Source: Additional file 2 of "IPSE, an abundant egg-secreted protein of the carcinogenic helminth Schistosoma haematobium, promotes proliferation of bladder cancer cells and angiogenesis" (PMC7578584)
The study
The authors ask whether eggs of the parasitic blood fluke Schistosoma haematobium, and a protein the eggs secrete called IPSE, affect the lining and blood vessels of the bladder. They inject eggs into mouse bladder walls and add recombinant IPSE to cultured urothelial and endothelial cells.

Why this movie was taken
It is the IPSE-treated culture of an in vitro angiogenesis assay; a companion movie shows cells without IPSE. Mouse 3B-11 endothelial cells were seeded at 30,000 per well on growth factor-reduced Matrigel in a 96-well plate, with the H03-H-IPSE form of the protein. The dose was 1.8 or 3.6 µg/mL; which one is shown here is not stated. Single panel, bright field, 2.5× magnification, 37 °C, no fluorescent marker; grey levels are transmitted light only. 16 frames; the printed clock (bottom right) runs from 00:00:00 to 05:08:59, so about 20 min apart if evenly spaced. No scale bar.

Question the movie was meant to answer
How do endothelial cells on Matrigel arrange themselves over about five hours in the presence of IPSE?

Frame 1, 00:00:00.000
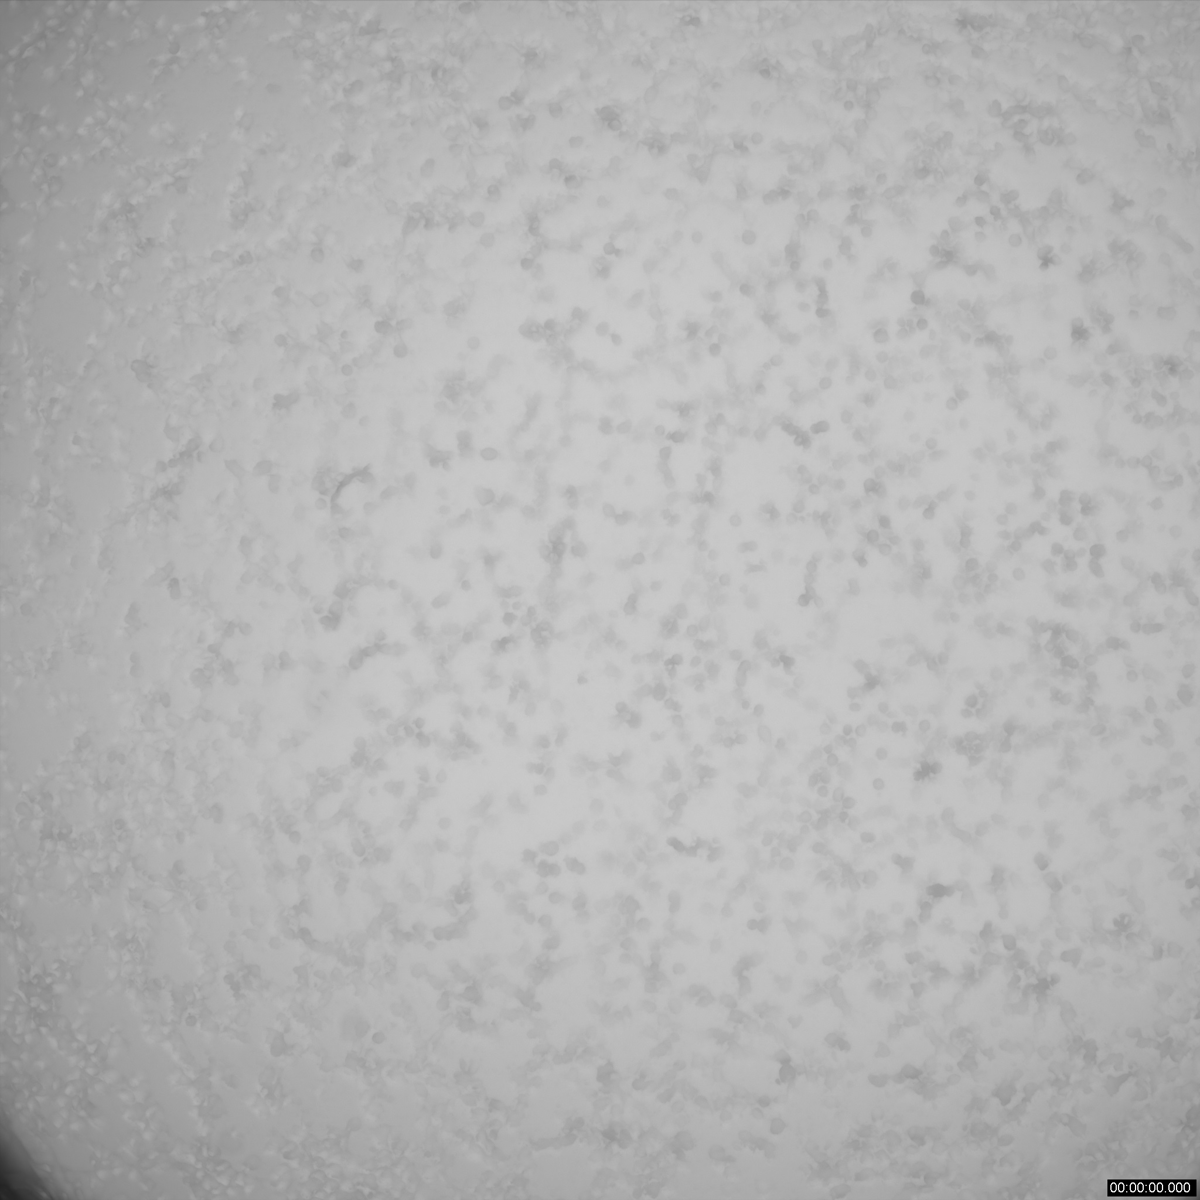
The system is a population of mouse 3B-11 endothelial cells, the cell type that lines blood vessels, on a soft gel of basement membrane proteins, mainly laminin and collagen IV. In other work, endothelial cells on Matrigel grip it through integrins, pull on it with actomyosin, extend toward neighbours along the strained matrix and join through cadherin junctions. Within hours this gathers scattered cells into cords around cell-free spaces. The process depends mostly on migration, traction and adhesion, since five hours leaves little time for proliferation. The experiment asks how this self-organization runs with IPSE present, a schistosome egg protein known to bind immunoglobulin and enter host cell nuclei. Any effect of IPSE has to be judged against the untreated companion movie.

At the start the cells have not organized. They lie across the well as rounded single cells, pairs and small clumps, with no continuous cords or enclosed meshes. The few short rows probably reflect clumping or chance settling at seeding, although early adhesion before the clock started is possible. Many cells are out of focus, probably because they sit at different heights on an uneven gel or are still settling, so fine protrusions could be missed.

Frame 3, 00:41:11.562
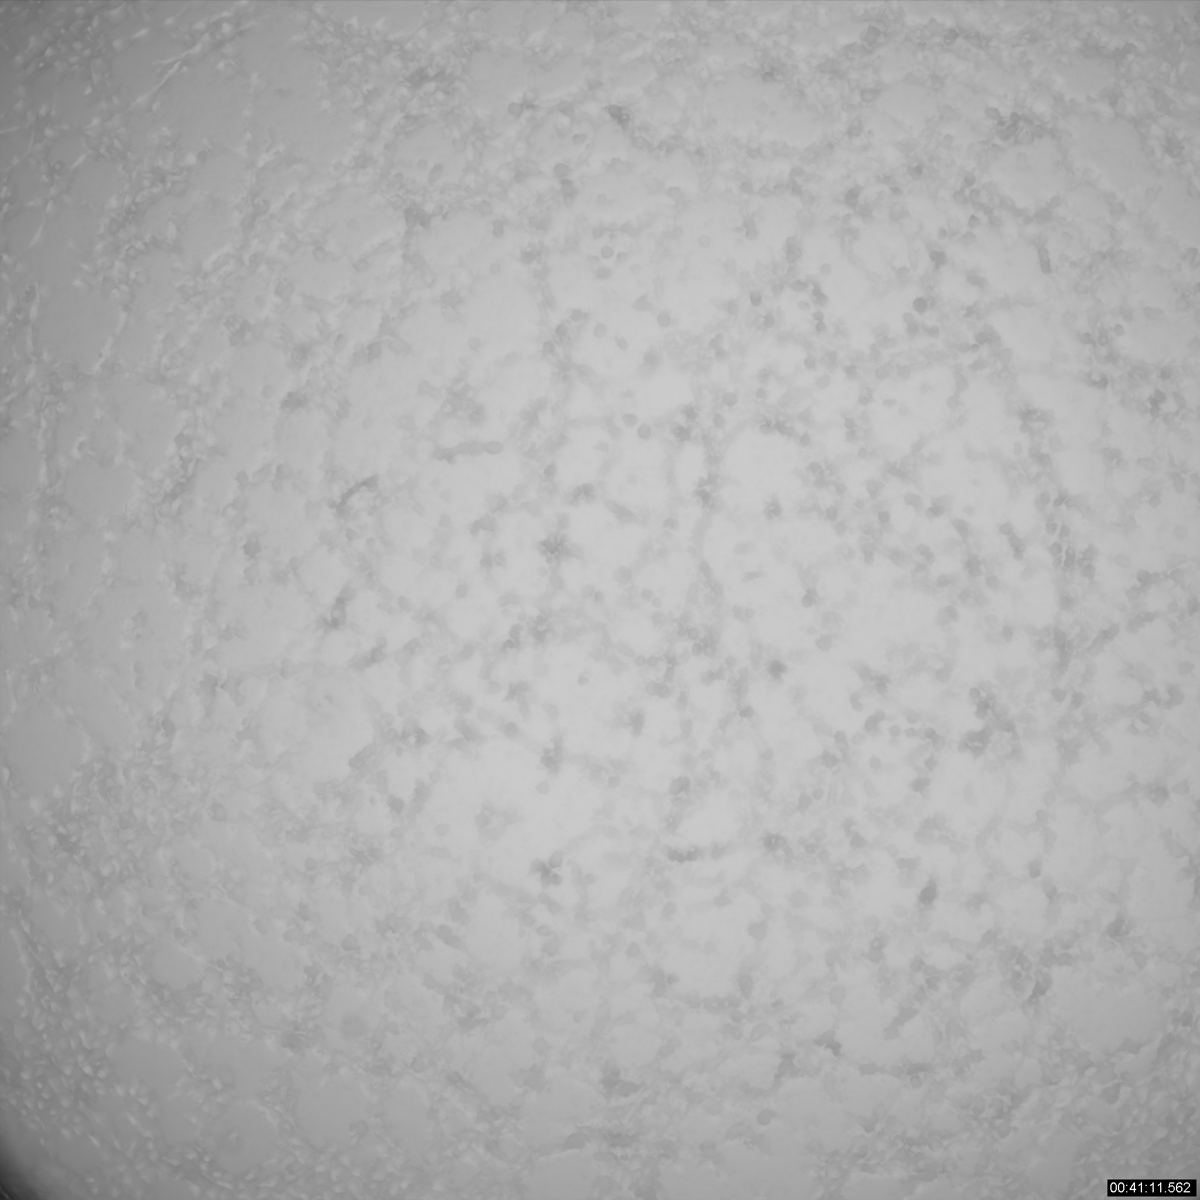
The endothelial cells have begun to assemble. They are drawing together into clumps and short, branching cords and leaving cell-free spaces between them. At about 20 minutes the pattern is still close to the seeded one, but by 41 minutes many scattered cells have joined neighbours and several gaps are partly or fully ringed by cells. Near the well's edge, some cells now form thin, drawn-out lines, suggesting that they have spread and elongated.

Some starting rows near the centre persist and become more continuous, so contacts made at seeding probably serve as seeds for cords. Rearrangement this fast fits existing cells gripping and pulling on the gel and on each other. Proliferation would be too slow, and settling alone would not readily link cells sideways into lines. Traction and junctions themselves are not visible here.

Many cells remain round and unconnected, so the network is immature. IPSE clearly does not block this first step, but whether it speeds it needs the untreated movie.

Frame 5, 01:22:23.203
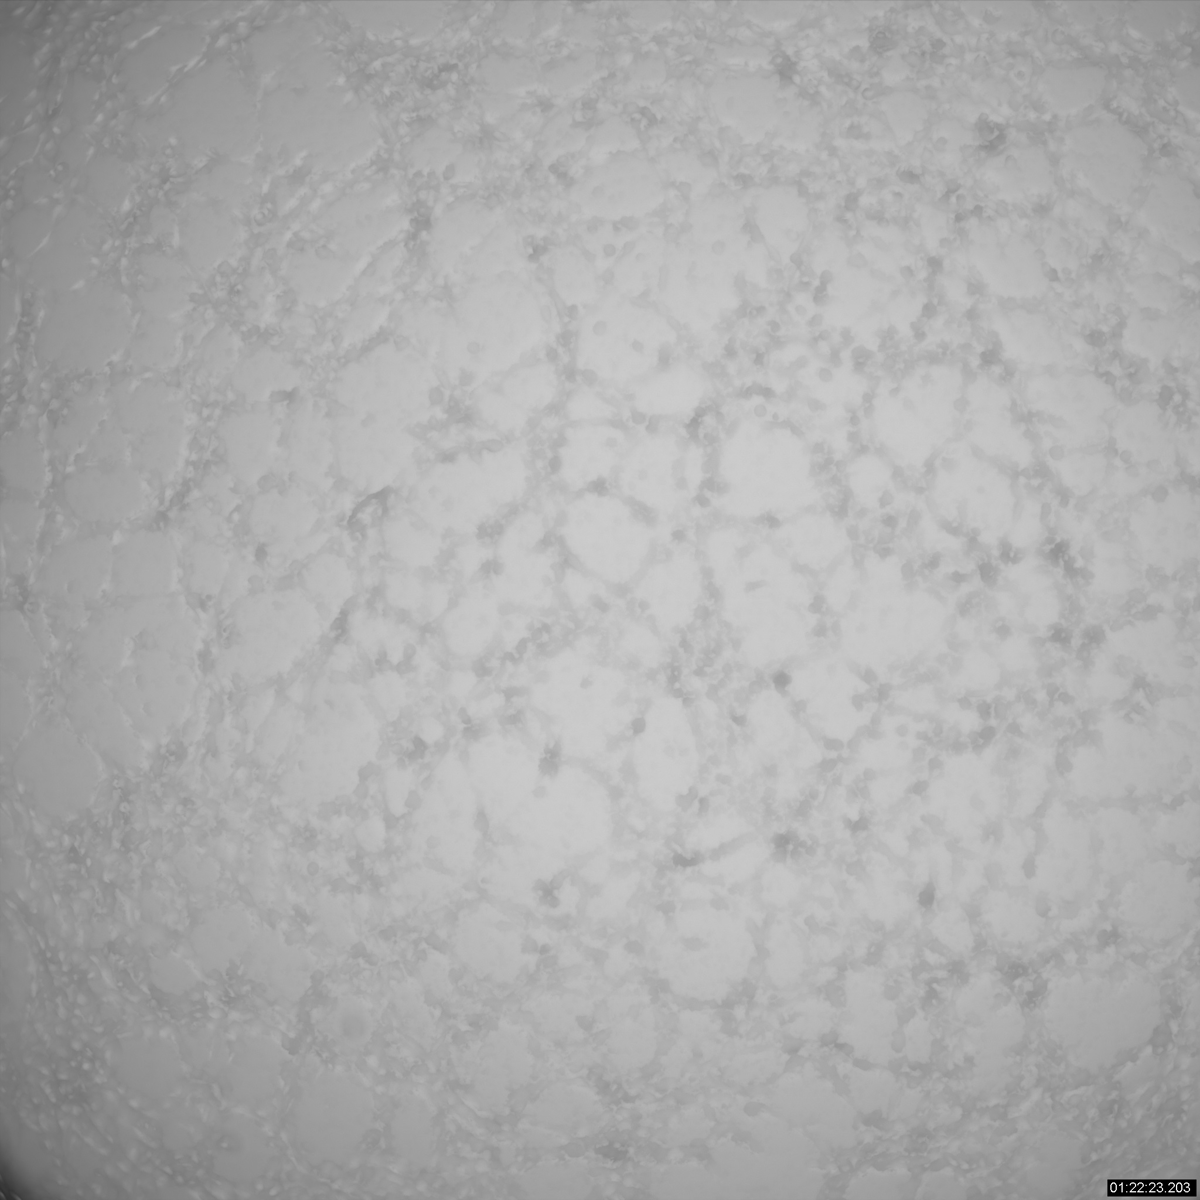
The endothelial cells have moved from short branching cords to a largely connected network, with many cell-free spaces now enclosed on all sides. Near the centre, gaps that were only partly ringed at 41 minutes gain bridges by about an hour, and by 82 minutes cords surround them. Scattered cells have become fewer inside these spaces as the borders have become more continuous, so the cells are probably moving or being pulled into neighbouring cords. A focus change could hide some cells, but not close the rings.

Several links are now thin and smooth between thicker clumps. These are probably elongated cells spanning gaps under actomyosin tension, while the clumps act as branch points. Several cords and spaces keep their earlier positions, supporting the idea that early contacts seed the pattern.

The network is still immature: many cords are several cells wide, and round cells remain loosely packed in places. Assembly continues with IPSE present, but this movie alone cannot show that IPSE drives it.

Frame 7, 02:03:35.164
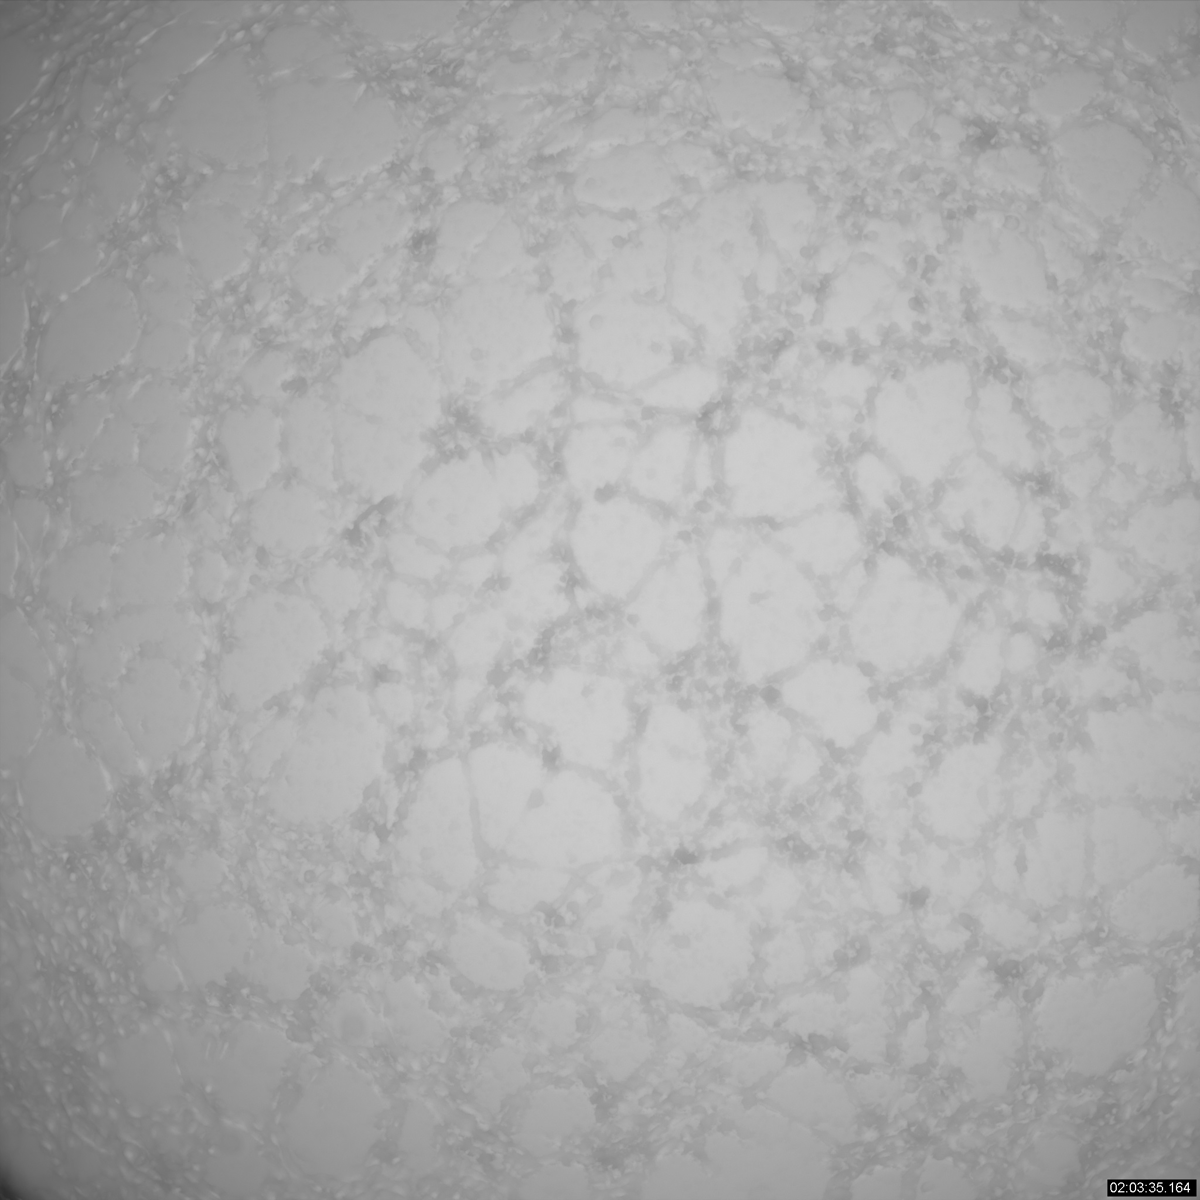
The endothelial cells have shifted from making connections to tightening those they have. Most meshes near the centre keep their places, but their borders condense: a loose column of separate cells at 82 minutes has become a compact, continuous cord by 103 minutes and is smoother by two hours. Nearby spaces gain clean, rounded outlines, and two neighbouring groups of cells gather into one dense clump at a branch point. A slight focus change could sharpen edges, but would not bring cells together.

Rounded meshes with smooth borders are what a network under tension would produce, probably as actomyosin contraction pulls cells along their cords and strengthening junctions hold them together. Within one large mesh, a faint strand has become a distinct thin bridge, probably of stretched cells, dividing the space.

Maturation is uneven. Loose, round cells still crowd several junctions and the outer areas, and a few remain isolated inside meshes, perhaps weakly attached or too far from neighbours to be recruited. The cords cannot be called tubes, since no lumen is resolved.

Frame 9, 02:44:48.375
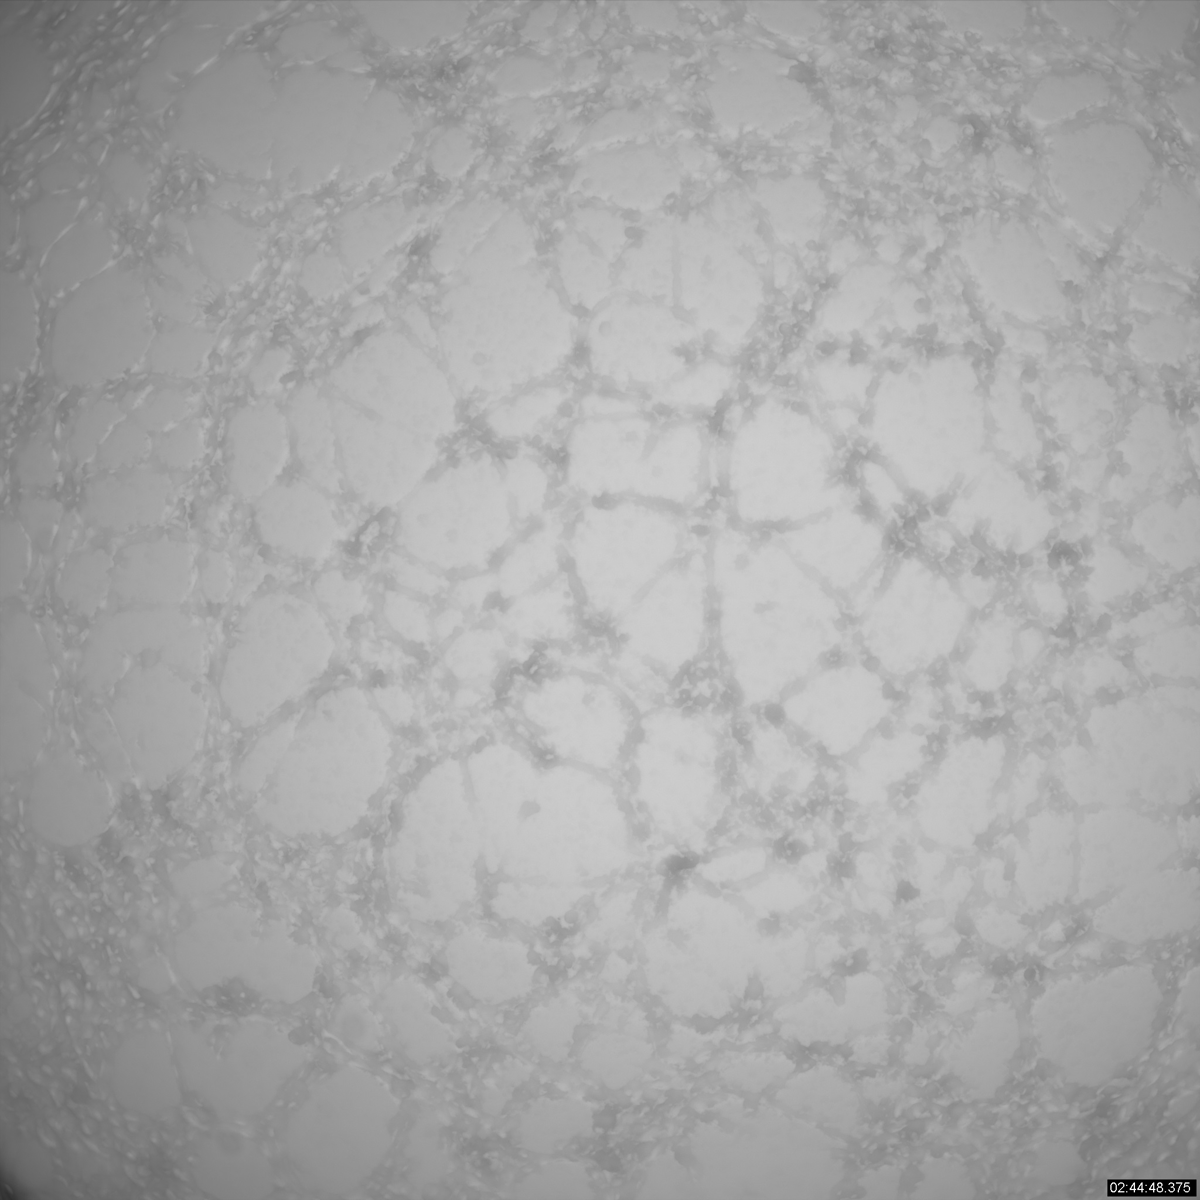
The endothelial network is starting to coarsen: cells keep condensing into strong cords and nodes while some weaker links give way. Near the centre, a faint strand that still divided a small mesh at two hours has parted by 2 h 24 min, leaving a stub on the upper cord and a gap about two cells wide; by 2 h 45 min the two spaces are one. Beside a dense clump to the right of centre, the border between two meshes has also opened, leaving short projections. The thin bridge in the large lower mesh has faded mid-span, so it has probably thinned or snapped.

The gel itself now shows the pull. Fine texture inside the meshes moves outward toward the surrounding cords, stretching the bare gel by roughly a fifth or more in 40 minutes in the meshes that can be followed, and it moves different ways in different meshes, which stage drift cannot explain. Cell traction is the likely source; in other work, blocking actomyosin stops both matrix recruitment and network formation on fibrous matrices (PMC6327038). The same pull probably packs cells into nodes and overloads spans only a cell or so thick. Most thicker cords hold their places relative to their neighbours, so this is local pruning rather than collapse. Crowded outer areas still lag.

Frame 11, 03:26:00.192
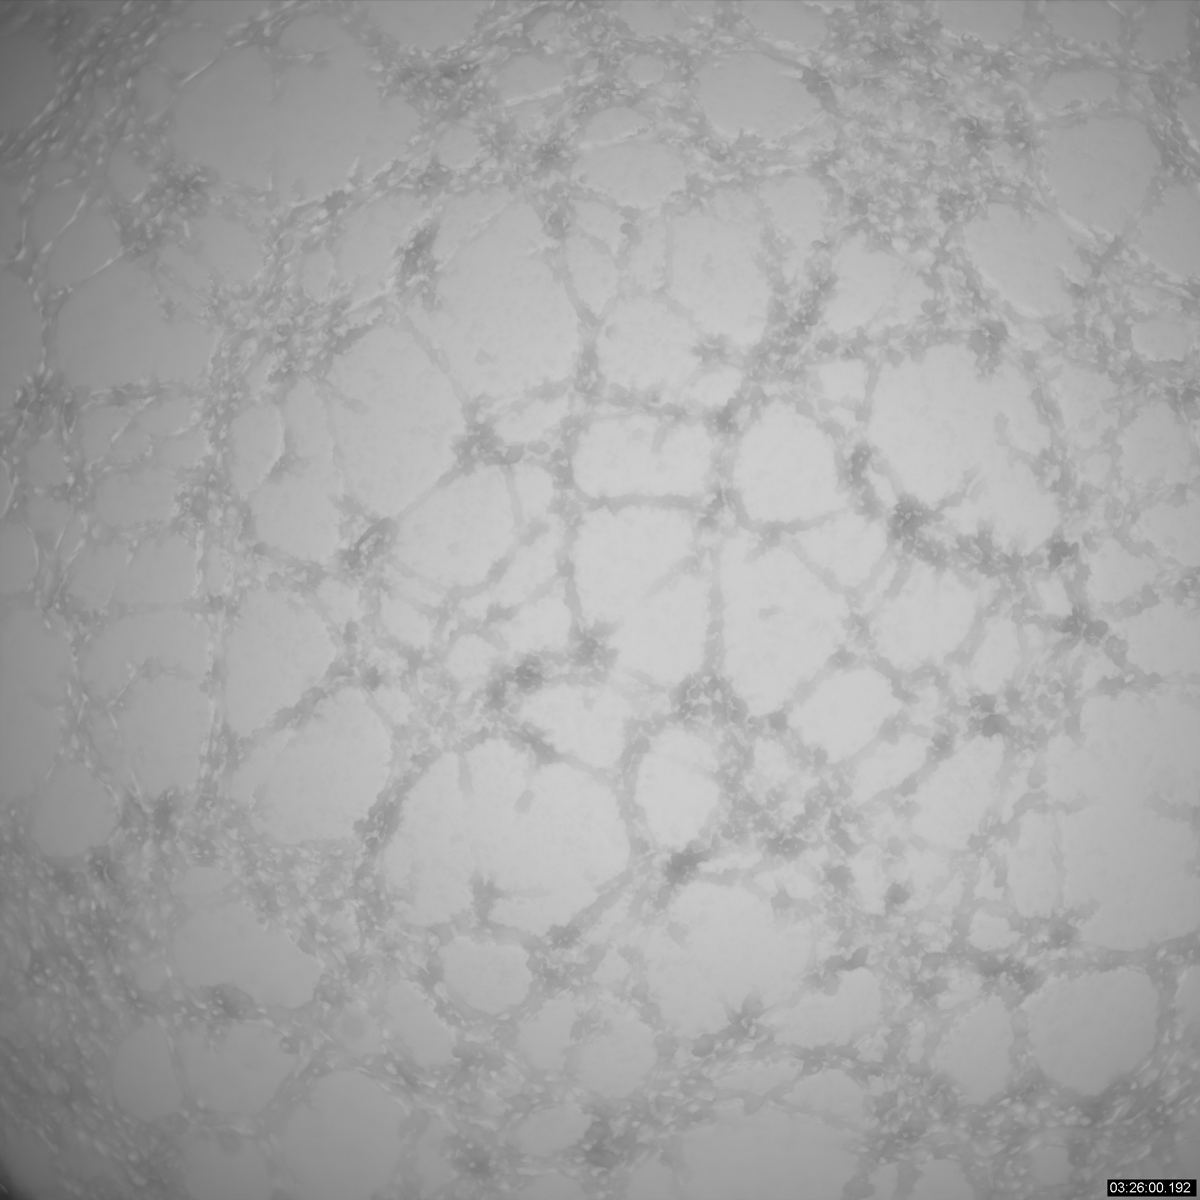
Coarsening has spread from a few weak links to much of the network: cells leave failing spans and gather in thicker cords and nodes, so the network has fewer, larger meshes. In the central mesh, the diagonal strand is cut back to a stub by 3 h 05 min. Over the same 20 minutes, the curved cord arching over the mesh to its lower left parts, and the neighbouring clump becomes denser, probably by taking in some of its cells.

The thin bridge in the large lower mesh is now clearly broken, with a stub above and a clump below, and that mesh has also absorbed a small space beneath it. A cell or small clump that lay alone inside it is now tied to the upper border by a thin stalk, so stranded cells can still be recruited. Toward the right side, two more links have opened.

The gel inside nearly every mesh that can be followed keeps stretching outward toward its cords, so the network is still under active pull. The surviving cords probably inherit the load of lost spans: the horizontal cord near the centre has become smoother and more even, while main branch points hold. This suggests tension is redistributed through a still-attached network. Crowded outer areas remain less resolved.

